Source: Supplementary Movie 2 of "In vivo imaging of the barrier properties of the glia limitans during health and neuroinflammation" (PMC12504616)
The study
The authors make a knock-in reporter mouse in which the astrocyte water channel aquaporin-4 is fused to the red fluorescent protein mRuby3, and test its use for imaging in healthy and inflamed brain and spinal cord.

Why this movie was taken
It is part of the first in vivo tests of the reporter, here in the brain of an anaesthetised Aqp4-mRuby3 mouse (the text uses heterozygotes), imaged by two-photon microscopy through skull drilled thin but not opened. Red: AQP4-mRuby3. Green: 10 kDa FITC-dextran in the blood vessel lumen, and also second harmonic signal from type I collagen in the dura mater and remaining skull bone (1045 nm excitation), so the green sources share one colour. A title card is followed by a single-panel 3D reconstruction of the cortical surface; no clock is visible in the frames supplied, and playback should not be read as biological time. Scale bar 50 µm in the first view.

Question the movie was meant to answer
Can AQP4-mRuby3 be detected in the living brain through a thinned skull, and where does it lie relative to the vessels and the overlying layers?

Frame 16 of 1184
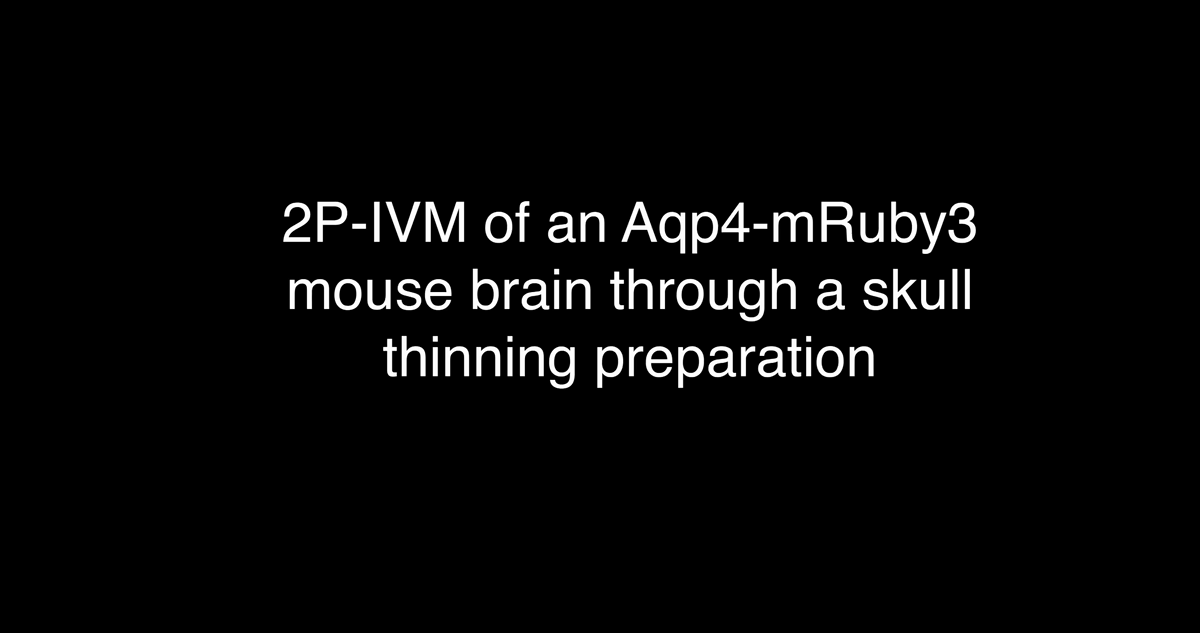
Astrocytes seal the surface of the mouse cortex: their endfeet abut one another beneath the pia as the superficial glia limitans, and the same kind of endfeet wrap vessels that dive into the tissue as the perivascular glia limitans. From other work, these endfeet concentrate the water channel aquaporin-4 in the membrane facing the basement membrane, anchored through the dystrophin complex and α-syntrophin, where it lets water move quickly between astrocyte and perivascular or subpial fluid. Above them lie pia, subarachnoid space with its vessels, arachnoid, collagen-rich dura and bone.

In this mouse AQP4 carries mRuby3, so the reporter should follow the channel protein itself rather than just fill the astrocyte. FITC-dextran marks the blood inside vessels, while second harmonic signal marks type I collagen in dura and residual skull; these two share a channel, so only shape and depth can separate them. Thinning rather than opening the skull leaves the meninges in place and probably limits the injury that could make astrocytes reactive and redistribute AQP4.

The experiment asks whether the tagged channel is detectable in life, and whether it lies below the dura and around vessels. This frame is only the title card, so it shows nothing yet about the tissue's state.

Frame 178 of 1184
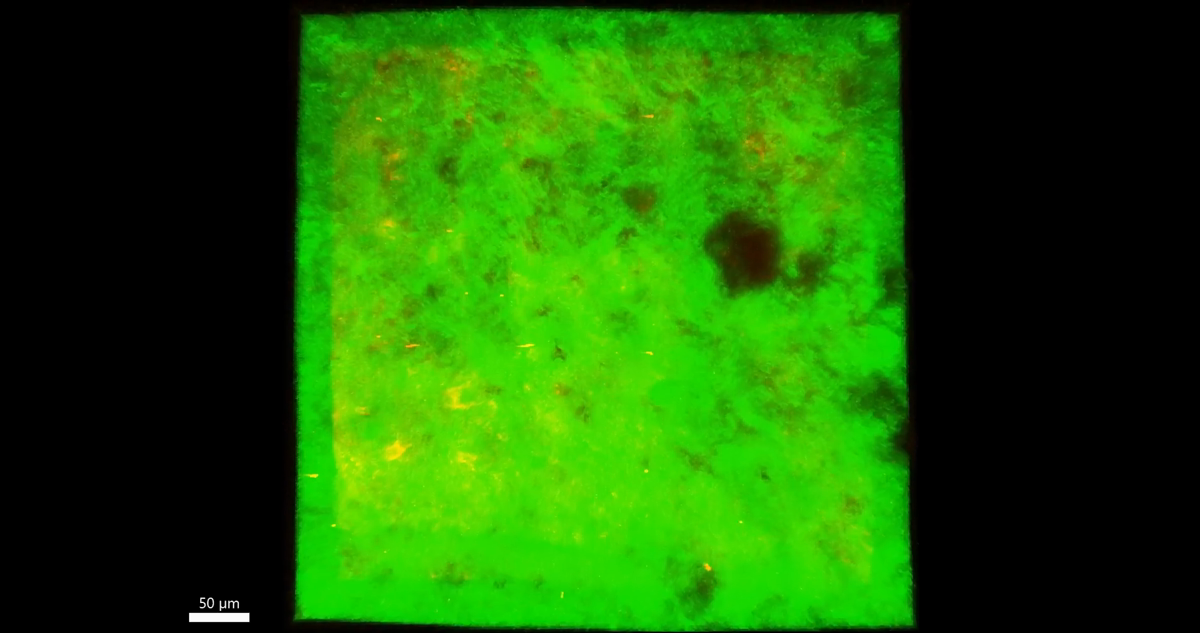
The dura and remaining skull cover the cortex as a nearly continuous collagen layer, which masks the astrocyte endfeet in the merged view without blocking their signal. The dominant signal forms a broad, matted, faintly fibrous sheet with no tubular vessel outlines, which fits second harmonic signal from type I collagen better than dextran confined to blood. Some could still be tracer: dural vessels are known to be fenestrated, and a 10 kDa dextran can leak from them. Taken alone, the mRuby3 signal spreads across most of the field as a mottled sheet with a few brighter arcs, as AQP4 seen through the collagen would.

The collagen is interrupted by a gap about 60 µm wide and many smaller ones. The large gap is probably a marrow or vascular space in the bone, or a place where collagen is sparse; the smallest could include osteocyte lacunae. The mRuby3-channel signal is weaker inside the large gap than around it, so the gap is no clear window: AQP4 may be weak beneath it, or its contents may block light. The small flecks bright in both channels are more likely autofluorescent cells or material than endfeet. AQP4's depth and its relation to vessels remain unresolved from this side.

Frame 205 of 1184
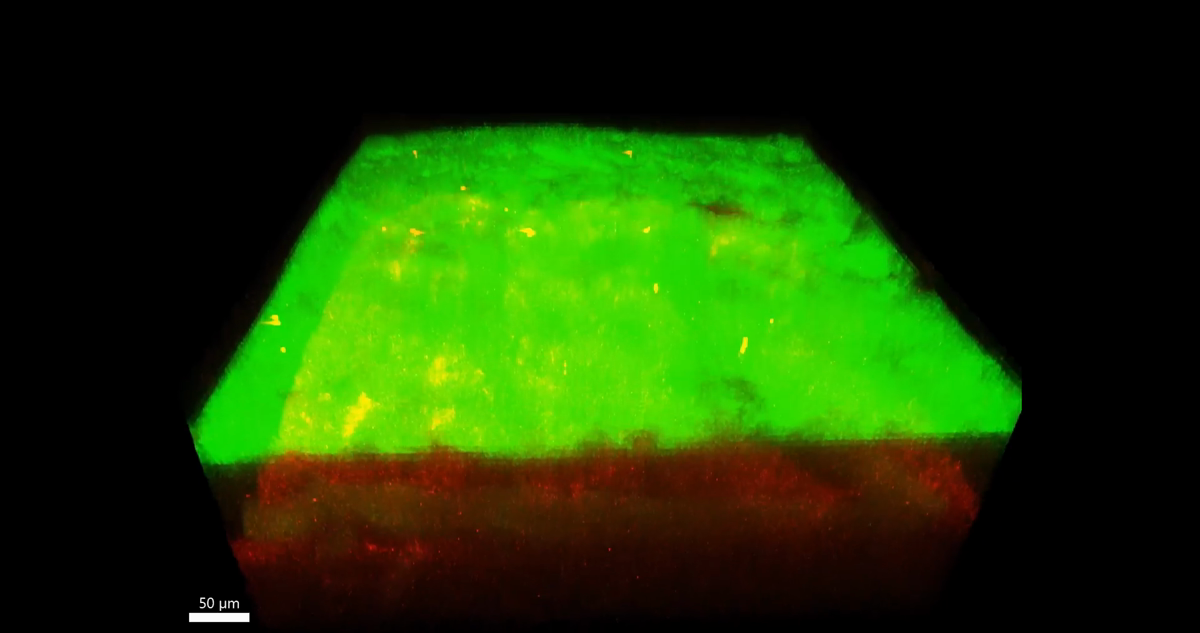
The dura and residual bone lie as a lid over the astrocyte layer. Now that the reconstruction is tilted, its cut side shows AQP4-mRuby3 signal beneath the collagen. The tissue itself has not changed; only the viewpoint has. Patchy mRuby3 signal just under the lid fits the superficial glia limitans, where endfeet pack against the pial basement membrane. The broad, duller patches interrupting it could be surface vessels or fluid space, but no lumen is resolved. Deeper down the signal fades, probably because endfeet are confined largely to vessel walls there and because bone and tissue scatter light.

A bright AQP4 patch first seen beside the large collagen gap slides behind it, shows through it for a moment, and comes out on the near side as the gap narrows to a slit. A source well below the collagen would move this way, so the brightening within the gap is AQP4 passing behind it rather than signal belonging to the gap. The small flecks bright in both channels shift relative to the sheet as objects above it would, so they are unlikely to be endfeet. Perivascular AQP4 is still undemonstrated.

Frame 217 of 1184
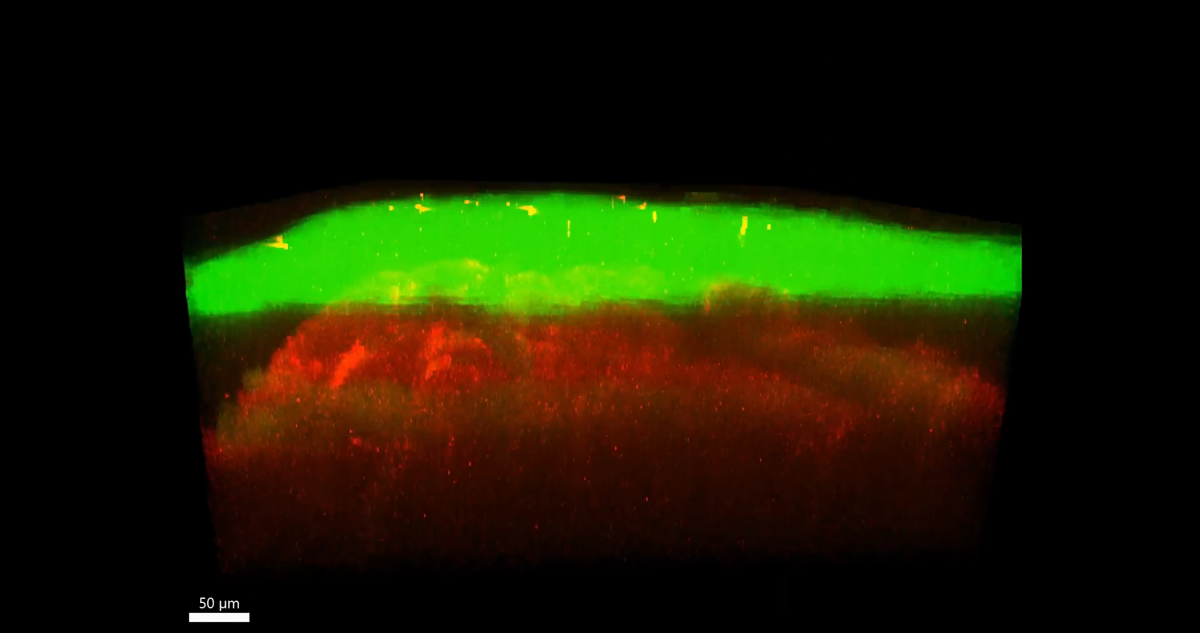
The cortex and its coverings are unchanged, but the view is now nearly edge-on and separates their layers: AQP4 lies on the brain side of the collagen. Patches that looked mixed with the collagen slide out from under it and become nearly pure mRuby3 signal, so that overlap came mostly from projection. The patch beside the large gap also shifts toward the collagen's lower edge, supporting a deeper source. The darker strip between collagen and AQP4 could include subarachnoid space, though oblique viewing prevents measuring it.

AQP4 is strongest in the shallow tissue, as expected for the superficial glia limitans, and includes bright curved streaks. These could be endfeet bordering surface vessels or local undulations of the glial surface. Broad oblique bands with weak dextran-channel signal interrupt the AQP4 and may be pial vessels, but no clear lumen or sheath confirms this. The dual-channel flecks stay near the collagen's outer side, making endfeet still less likely.

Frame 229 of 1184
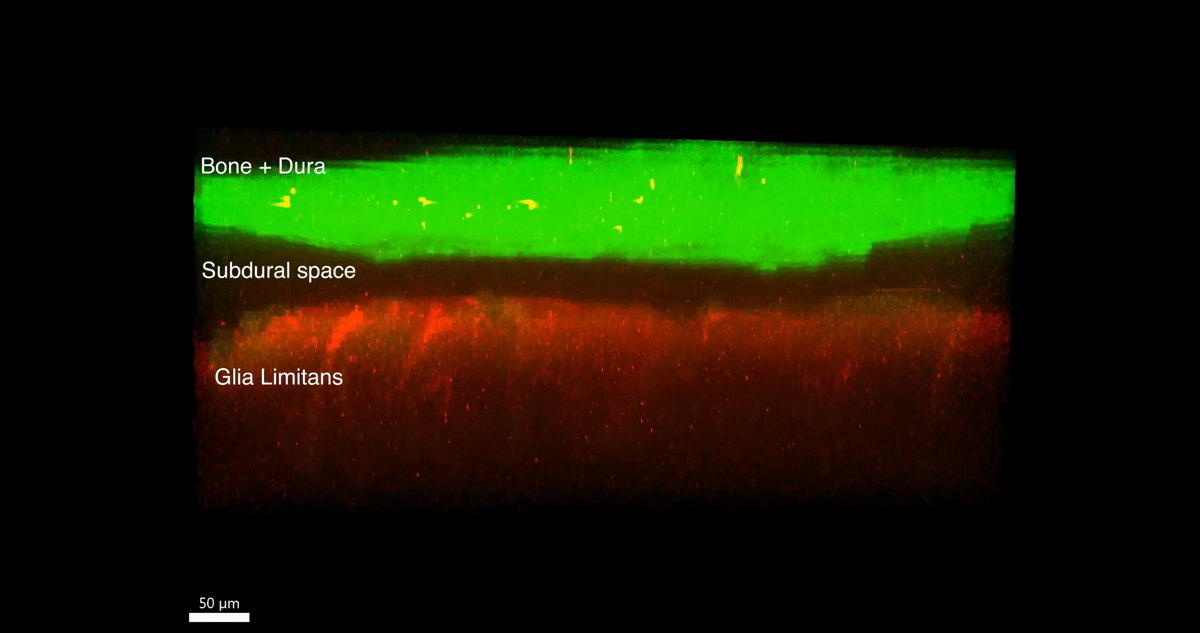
The cortex holds its AQP4 in a shallow sheet of astrocyte endfeet, separated from the collagen by a nearly signal-free gap, and only the viewpoint has changed. As the view levels, AQP4 patches that seemed spread over a wide area line up along one upper border, as expected of a superficial glia limitans, and the signal fades below it. The authors label the gap subdural space; from other work, that is only a potential space in healthy meninges, so it probably includes arachnoid, subarachnoid space and pia, which have little signal here. It looks roughly 30 µm deep, though the lid is now seen slightly from below.

Weak dextran-channel patches sit at or just above the AQP4 border, strengthening the case for pial vessels. Faint AQP4 streaks descend from it, perhaps endfeet along penetrating vessels, but axial blur could mimic them and no lumen shows. The dual-channel flecks lined up along the collagen's outer face in passing, confirming they are not endfeet.

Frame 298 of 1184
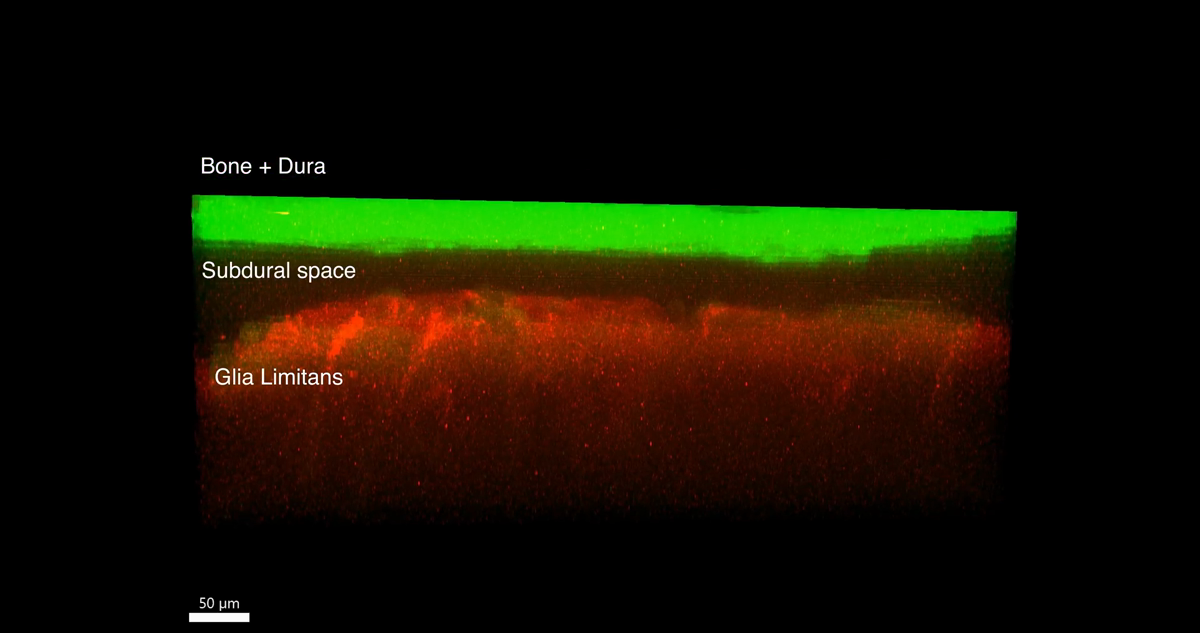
The tissue itself is unchanged: the authors are digitally paring away the outer part of the bone and dura, leaving the astrocyte sheet below in place. The lid thins from its outer side while its inner border stays put, and nearly all the dual-channel flecks go with the removed part. This places them in or on the outer covering, not in the glia limitans.

The AQP4 border now looks gently scalloped rather than flat. In one notch, a faint rounded profile about 20 µm across sits between two AQP4-rich shoulders, and a bright streak runs down from one of them. This would fit endfeet of the superficial glia limitans dipping around a pial vessel, perhaps continuing along a penetrating branch. However, the profile has little dextran signal, so a fold of the surface is also possible. Duller dextran-channel patches still interrupt the AQP4 elsewhere, without a clear lumen. The sparse specks in the gap and the deep tissue are probably detector noise, not AQP4.

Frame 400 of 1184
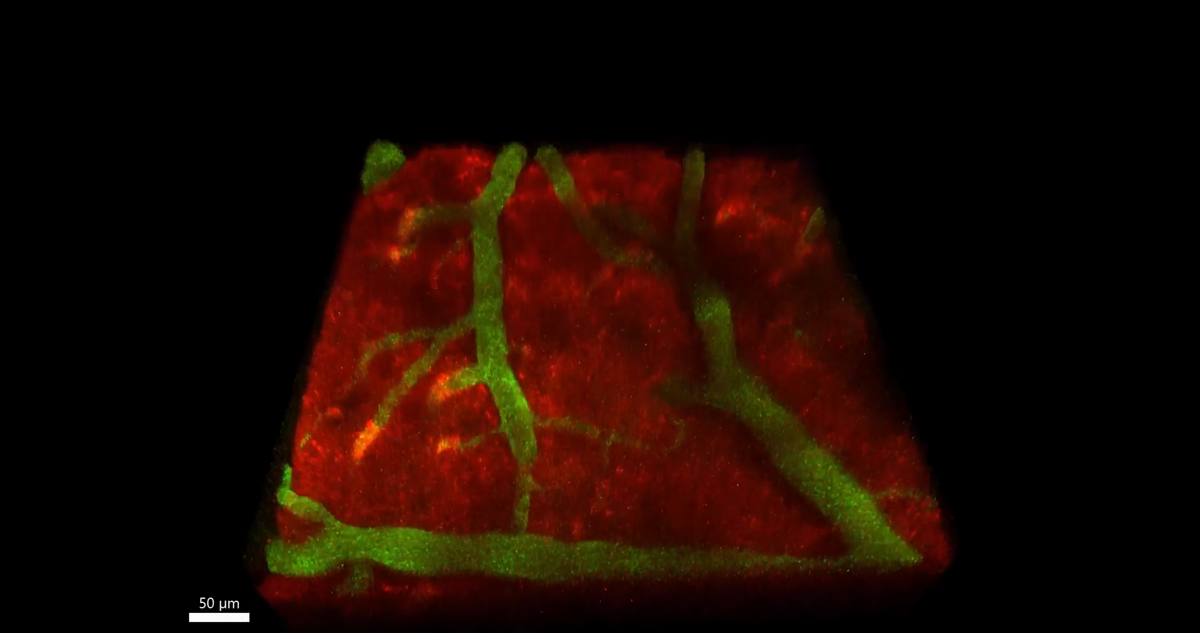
The blood supply now shows its relation to the astrocyte layer: pial vessels run across the AQP4-rich superficial glia limitans, and several side branches appear to turn down into the cortex. The tissue has not changed. The authors removed the rest of the collagen and tilted the view, and the dextran channel also brightens about twofold while AQP4 stays level, probably by rescaling. With collagen gone, dextran fills smooth branching tubes, the trunks roughly 20–35 µm wide, confirming that the duller patches in earlier views were pial vessels.

The trunks carry little AQP4 on their exposed side, as expected for vessels outside the glial sheet. AQP4 instead intensifies at the far ends of several branches. These ends match the oblique streaks seen side-on, so they are probably entry points where superficial endfeet continue into perivascular sheaths. This is the best evidence yet for perivascular AQP4, although overlap in projection remains possible. Darker areas in the sheet are probably shadows rather than gaps in endfoot coverage: one stretch of the far trunk loses its dextran signal where the sheet around it also darkens, as light loss above both would cause.

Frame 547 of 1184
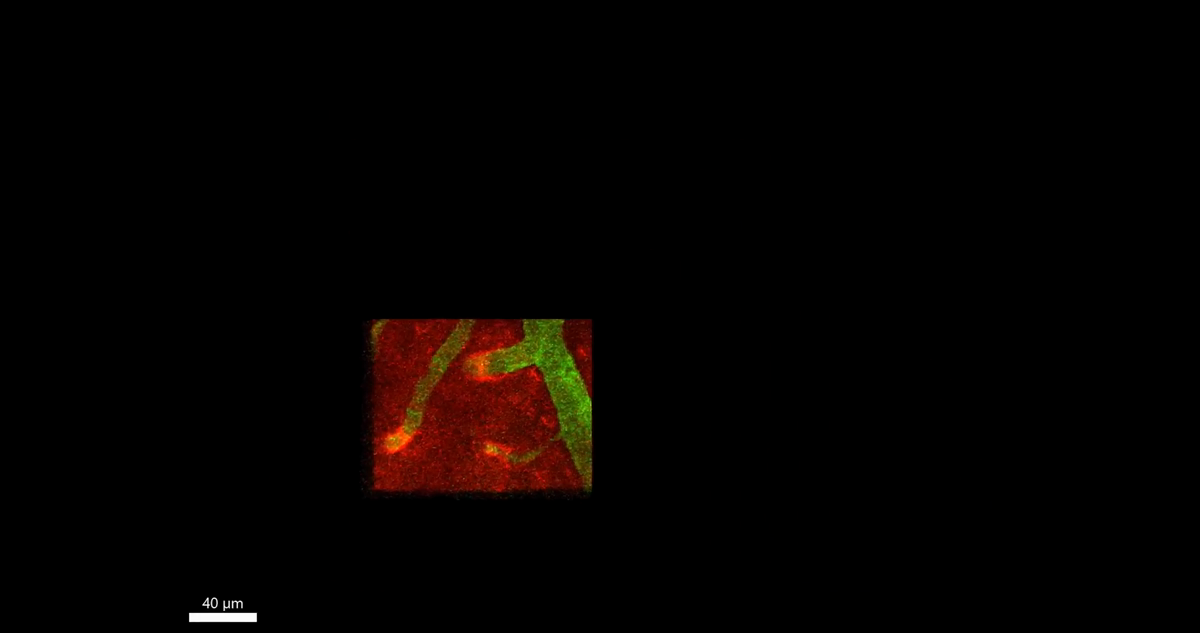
The astrocyte layer appears to continue from the brain surface onto vessels entering the cortex, and the authors now isolate three such entry points beside one pial trunk, labelling it as a blood vessel. The tissue is unchanged: the view has turned to nearly straight down and been cropped. Before the crop, more dextran-filled branches show the same AQP4-mRuby3 cap, including a thick side branch and a fine hooked vessel farther along this trunk and a ringed vessel beyond the other trunk. A few blunt vessel ends have no bright cap, so not every one marks an entry.

Each of the three branches, roughly 4–14 µm wide, runs over the sheet with little AQP4 around it, then gains a bright collar near its end. The collars stay there through the turn, and the longest shortens to a compact cap, as a steeply descending sheath should when seen end-on. This weakens chance overlap as an explanation. Around the thickest branch, AQP4 borders the lumen and curves around its tip. Part of the brightness probably comes from looking down a column of endfoot membrane, so it need not mean denser AQP4.

The darkest part of the sheet lies directly below the large collagen gap, and the trunk there loses about nine-tenths of its dextran signal. The gap's contents, perhaps marrow or blood, probably shade the tissue. Without flow direction, arterioles and venules cannot be distinguished.

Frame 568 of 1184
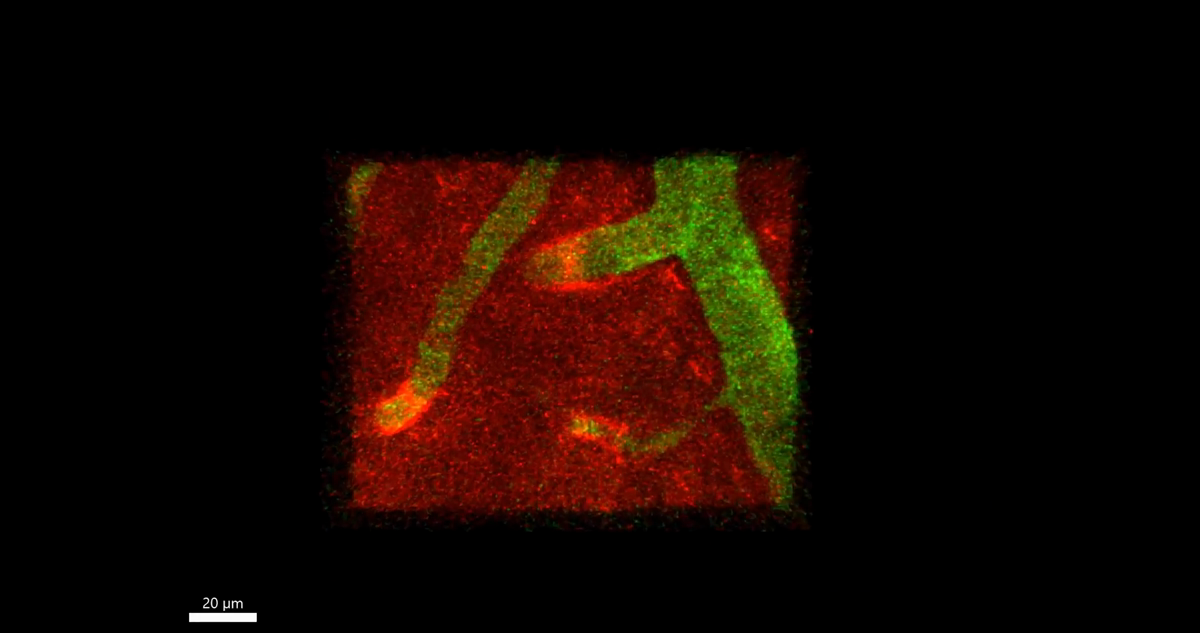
The perivascular astrocyte endfeet now resolve as sheaths with blood inside them. The tissue is unchanged and the view has only moved closer. At the longest branch, AQP4-mRuby3 edges both sides of a dextran-filled core about 8 µm wide, as a tube of endfeet outside the vessel wall should. The thinnest branch has a similar but patchier collar.

At the thickest branch, AQP4 flanks the lumen and also crosses it as a band. The earlier note had AQP4 curving around the tip, but the strongest band actually crosses short of it, and dimmer dextran continues beyond. The band is probably the lip of the superficial glia limitans, where the vessel slips beneath the sheet and its endfeet become perivascular.

Short AQP4 streaks beside the pial trunk could be endfeet where the cortical surface folds around it. The vessel wall and any perivascular space between blood and endfeet remain unresolved.

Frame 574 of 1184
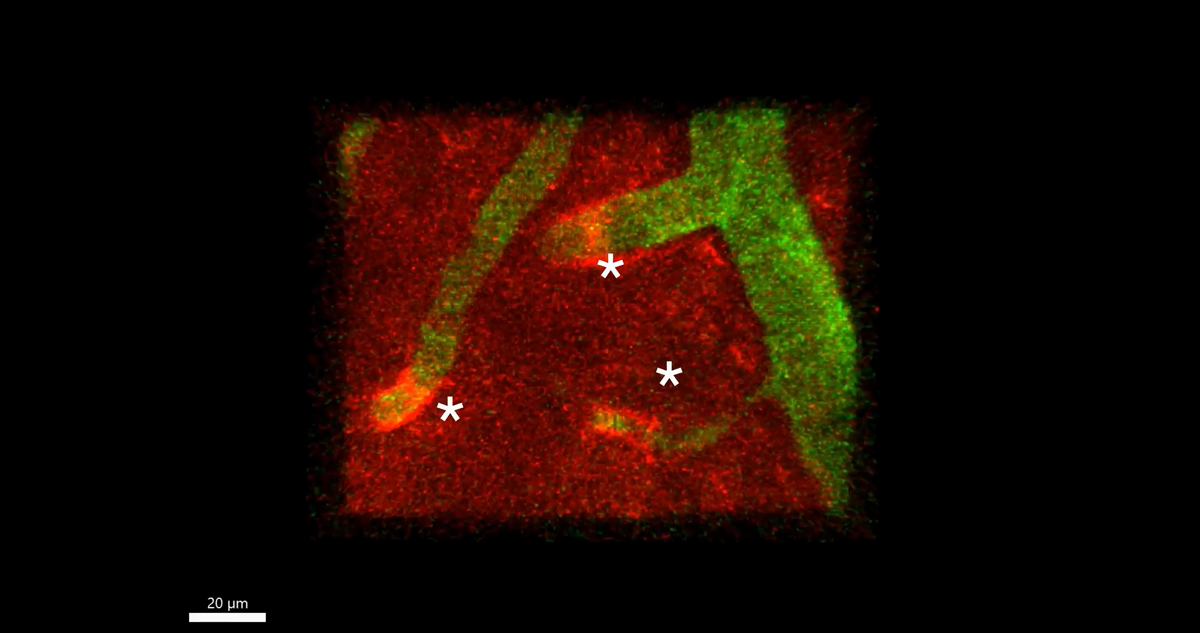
The astrocyte layer and its vessels show no change; the view moves slightly closer and the authors add three asterisks, apparently to mark where pial branches pass into the cortex. Two sit beside the AQP4-mRuby3 collars of the longest and thickest branches, where superficial glia limitans probably becomes perivascular. The third lies over open endfoot sheet away from the thinnest branch's collar. The marks stay fixed on screen as the tissue enlarges, so that offset probably has no biological meaning.

Along the thickest branch, an AQP4 line follows one side from the crossing band back toward the trunk, while the lumen's upper face stays mostly uncovered. The vessel may settle into a groove of endfeet before the sheet closes over it, making the transition gradual. A small dextran-filled spur on the trunk points toward the thinnest branch, suggesting they connect, though the dextran between them is very faint.

